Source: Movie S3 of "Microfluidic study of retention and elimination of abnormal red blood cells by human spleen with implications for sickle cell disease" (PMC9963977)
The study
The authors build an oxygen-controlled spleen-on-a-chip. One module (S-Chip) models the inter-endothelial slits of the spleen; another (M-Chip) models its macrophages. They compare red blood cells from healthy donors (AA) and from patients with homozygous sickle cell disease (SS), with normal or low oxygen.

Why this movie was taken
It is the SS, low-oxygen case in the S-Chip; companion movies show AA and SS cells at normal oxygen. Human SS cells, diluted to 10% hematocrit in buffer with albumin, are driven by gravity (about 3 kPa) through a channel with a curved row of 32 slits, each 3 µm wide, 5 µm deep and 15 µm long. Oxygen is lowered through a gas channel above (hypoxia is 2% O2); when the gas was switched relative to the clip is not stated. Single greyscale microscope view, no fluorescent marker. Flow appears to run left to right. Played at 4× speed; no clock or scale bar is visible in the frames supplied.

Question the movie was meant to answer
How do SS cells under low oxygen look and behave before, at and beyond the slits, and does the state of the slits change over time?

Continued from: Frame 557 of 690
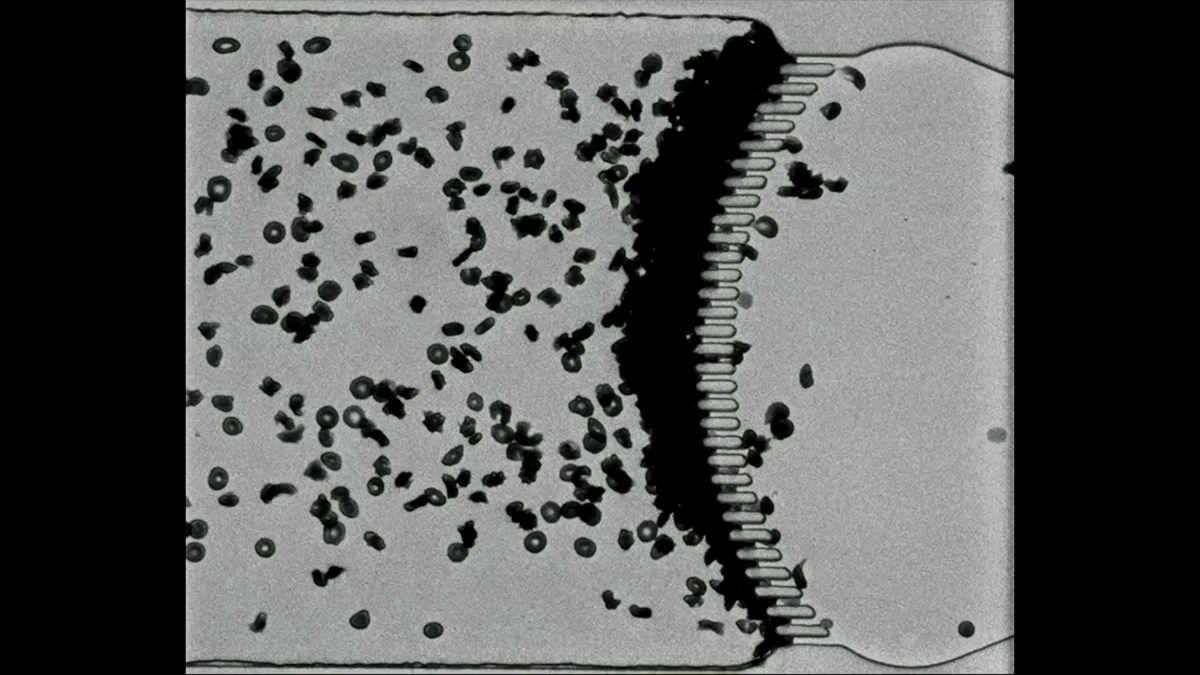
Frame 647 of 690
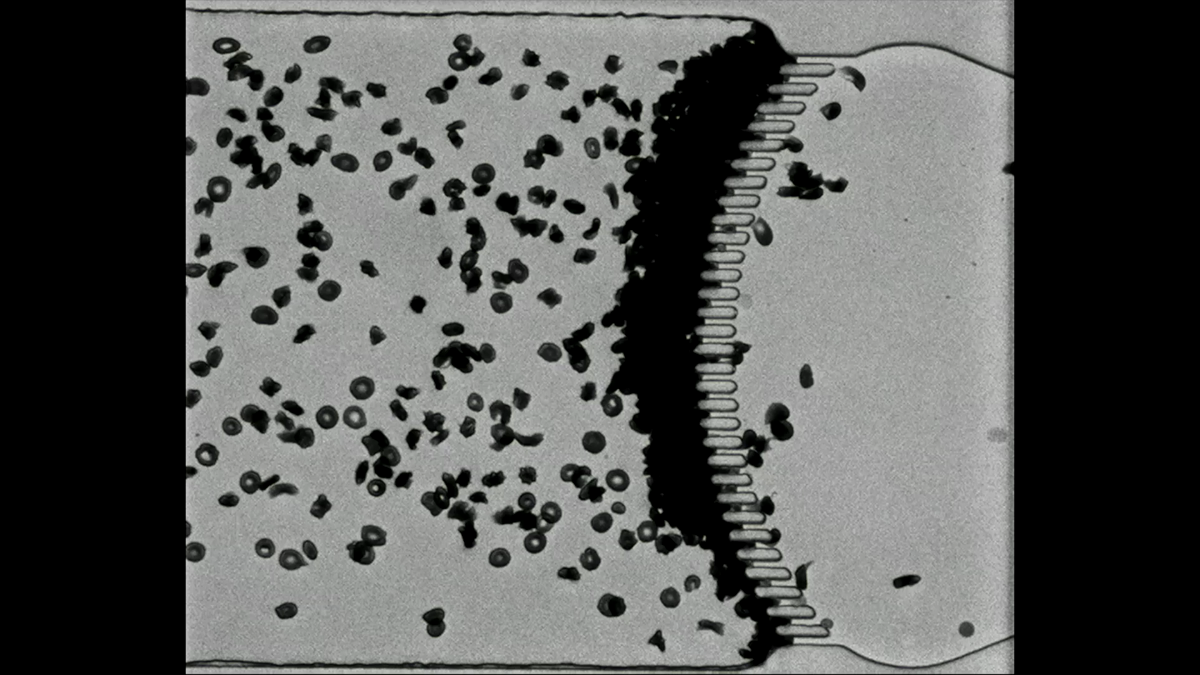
The thin lower corner yielded again under pressure. SS cells along the lower channel blurred and stretched out toward the lowest slits, advancing three diameters or more, and a streak and then rod-like cells emerged beyond them. No bare gap showed, so the cells were probably driven through the packing. Next the upper-middle exits gave way: a small cluster that had collected there was swept off in a burst of smeared cells, and several then drifted downstream. Flow then fell, with sharp discs advancing about one diameter per step, although the corner plug now looks slimmer.

Passage also left new attachments. A rod-shaped cell near the lower outlet has stopped, probably stuck edge-on or distorted, and upstream a second cell has joined a held disc. The crescent by the top slit and most other exit cells resisted the surge.

The pale attached cells kept fading. The mid-row one is now almost invisible and the round one near the lower outlet has lightened too, while a sharp neighbour beyond the slits stayed dark. Steady haemoglobin loss is therefore likely.

One pale-centred disc held near the lower wall has developed a dark band across its centre, perhaps the start of sickling. Other held discs and spiky cells keep their shapes.

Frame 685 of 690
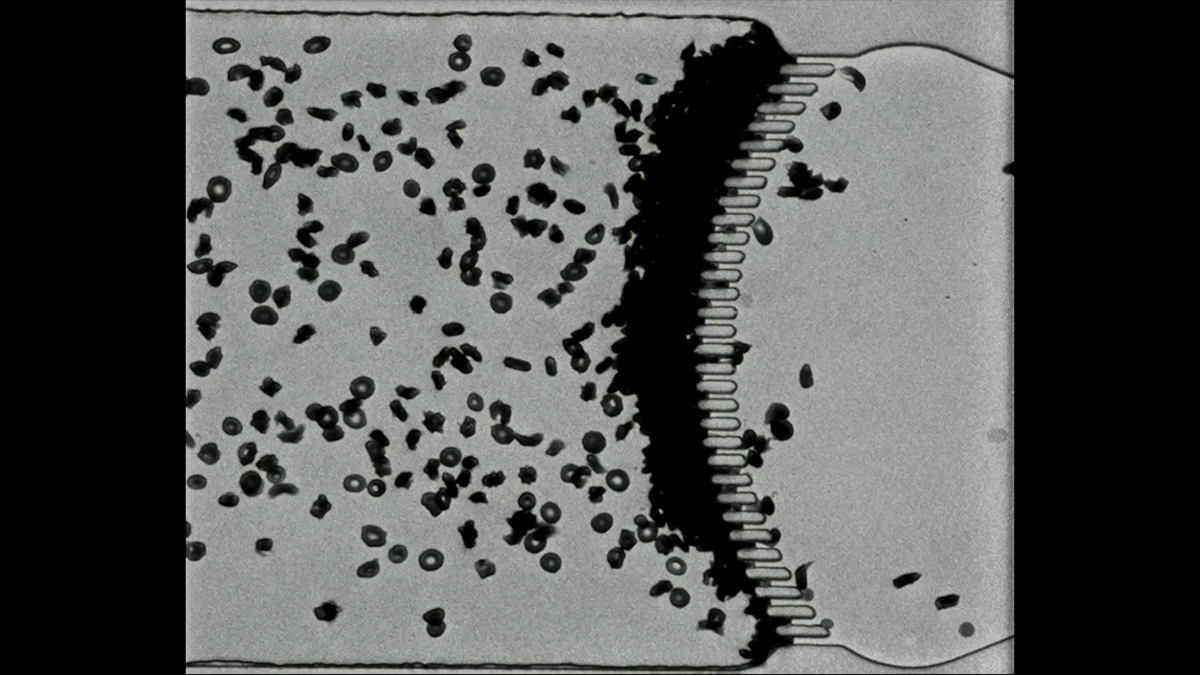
The obstructed row is still leaking, and the leak leaves cells behind. A second rod-shaped SS cell has settled beside the first near the lower outlet and held its place, while two blurred cells farther beyond the slits came and went. At the corner, a stretched cell slipped into the plug near the lowest slits. Free cells upstream still advance only about one or two diameters per step, so resistance remains high. The plug, the crescent by the top slit and most exit cells barely change.

One wall-held disc near the lower wall gives the clearest view of sickling. The dark band across its pale centre spread step by step, and the disc contracted into a compact, barrel-shaped, sharp-cornered cell without leaving its place. The gradual course argues against replacement and fits polymer pulling the membrane in; tipping on a tether is the weaker alternative. A drifting oval likewise became a rod, but while moving, which favours rotation. A held crescent keeps its curve and a star keeps its spikes, so these cells had changed earlier. Smooth discs persist beside them, so cells under the same low oxygen sickle at different times, or some not at all.

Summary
The chip mimics splenic filtration: red cells must deform to pass 3 µm slits, and retained cells become part of the filter. No clock is visible, so times are frame numbers; each recorded image is repeated for about seven or eight frames. At frame 1 the row was almost entirely open. By frame 85 some SS cells passed while others lodged, mainly in the upper slits. The clusters joined by frame 151 and spanned the row by frame 175.

Flow then slowed, probably because packed cells carried most of the pressure drop. The thin lower corner repeatedly yielded and reclogged (around frames 189–197, 227, 271–309 and 347–355), its bypass flow probably delivering each replacement plug. It was quieter from about 377 to 579, then yielded again near 587–601. Meanwhile the upper plug thickened from about one and a half cell diameters at 181 to four at 685, leaking single cells and occasional bursts (219, 609). Upstream, wall-held cells rose from about 8 (frames 211–279) to 90 (617–685). Several attached cells changed shape, and a few rounded up and faded.

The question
Largely answered. Before the slits, pale-centred discs travel beside spiky, angular and curved cells. At the slits they build a deep, leaky plug. Beyond them, some wash away and others stay attached. The row's state changes: open at 1, obstructed by 175, briefly relieved, thicker but leaking at 685.

Some sickling happens in view: the teardrop by the top slit bends into a crescent (331–437), a held oval darkens and grows a point (347–377), and a held disc contracts into a barrel (639–685). Companion clips support low oxygen as a cause. In Movie S4, of the same field, the crescent rounds, the pointed cell and the barrel regain their pale centres, many spiky wall-held cells become discs, and the plug loosens on reoxygenation. In the normoxic SS clip (Movie S2) denser cells still stream through the row without a plug spanning it. The plug hides individual slits, so their occupancy cannot be counted, and the gas timing is unknown.

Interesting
1. Some attached cells appear to lyse. A mid-row exit cell turns angular (287–301), rounds up near 511 and nearly vanishes by 650; the cell near the lower outlet shortens, rounds, then pales after 557, and is barely visible in Movie S4. Neighbours stay dark and the pillars sharp, so haemoglobin loss is likely; light damage is not excluded. Test with a membrane dye, absorbance, lower light and AA cells.

2. Smooth discs also stick to the upstream wall, and held cells accumulate as flow slows. Adhesion may therefore not require visible distortion; settling could contribute. Test AA cells, wall coatings and adhesion-blocking antibodies at matched flow.

3. The plug yields repeatedly at its thin corner, so retention may depend on a collective yield threshold as well as single-cell stiffness. The cycles are clear; the mechanism is probable. Test by stepping pressure, hematocrit and oxygen while measuring flow, and by mixing in labelled AA cells.

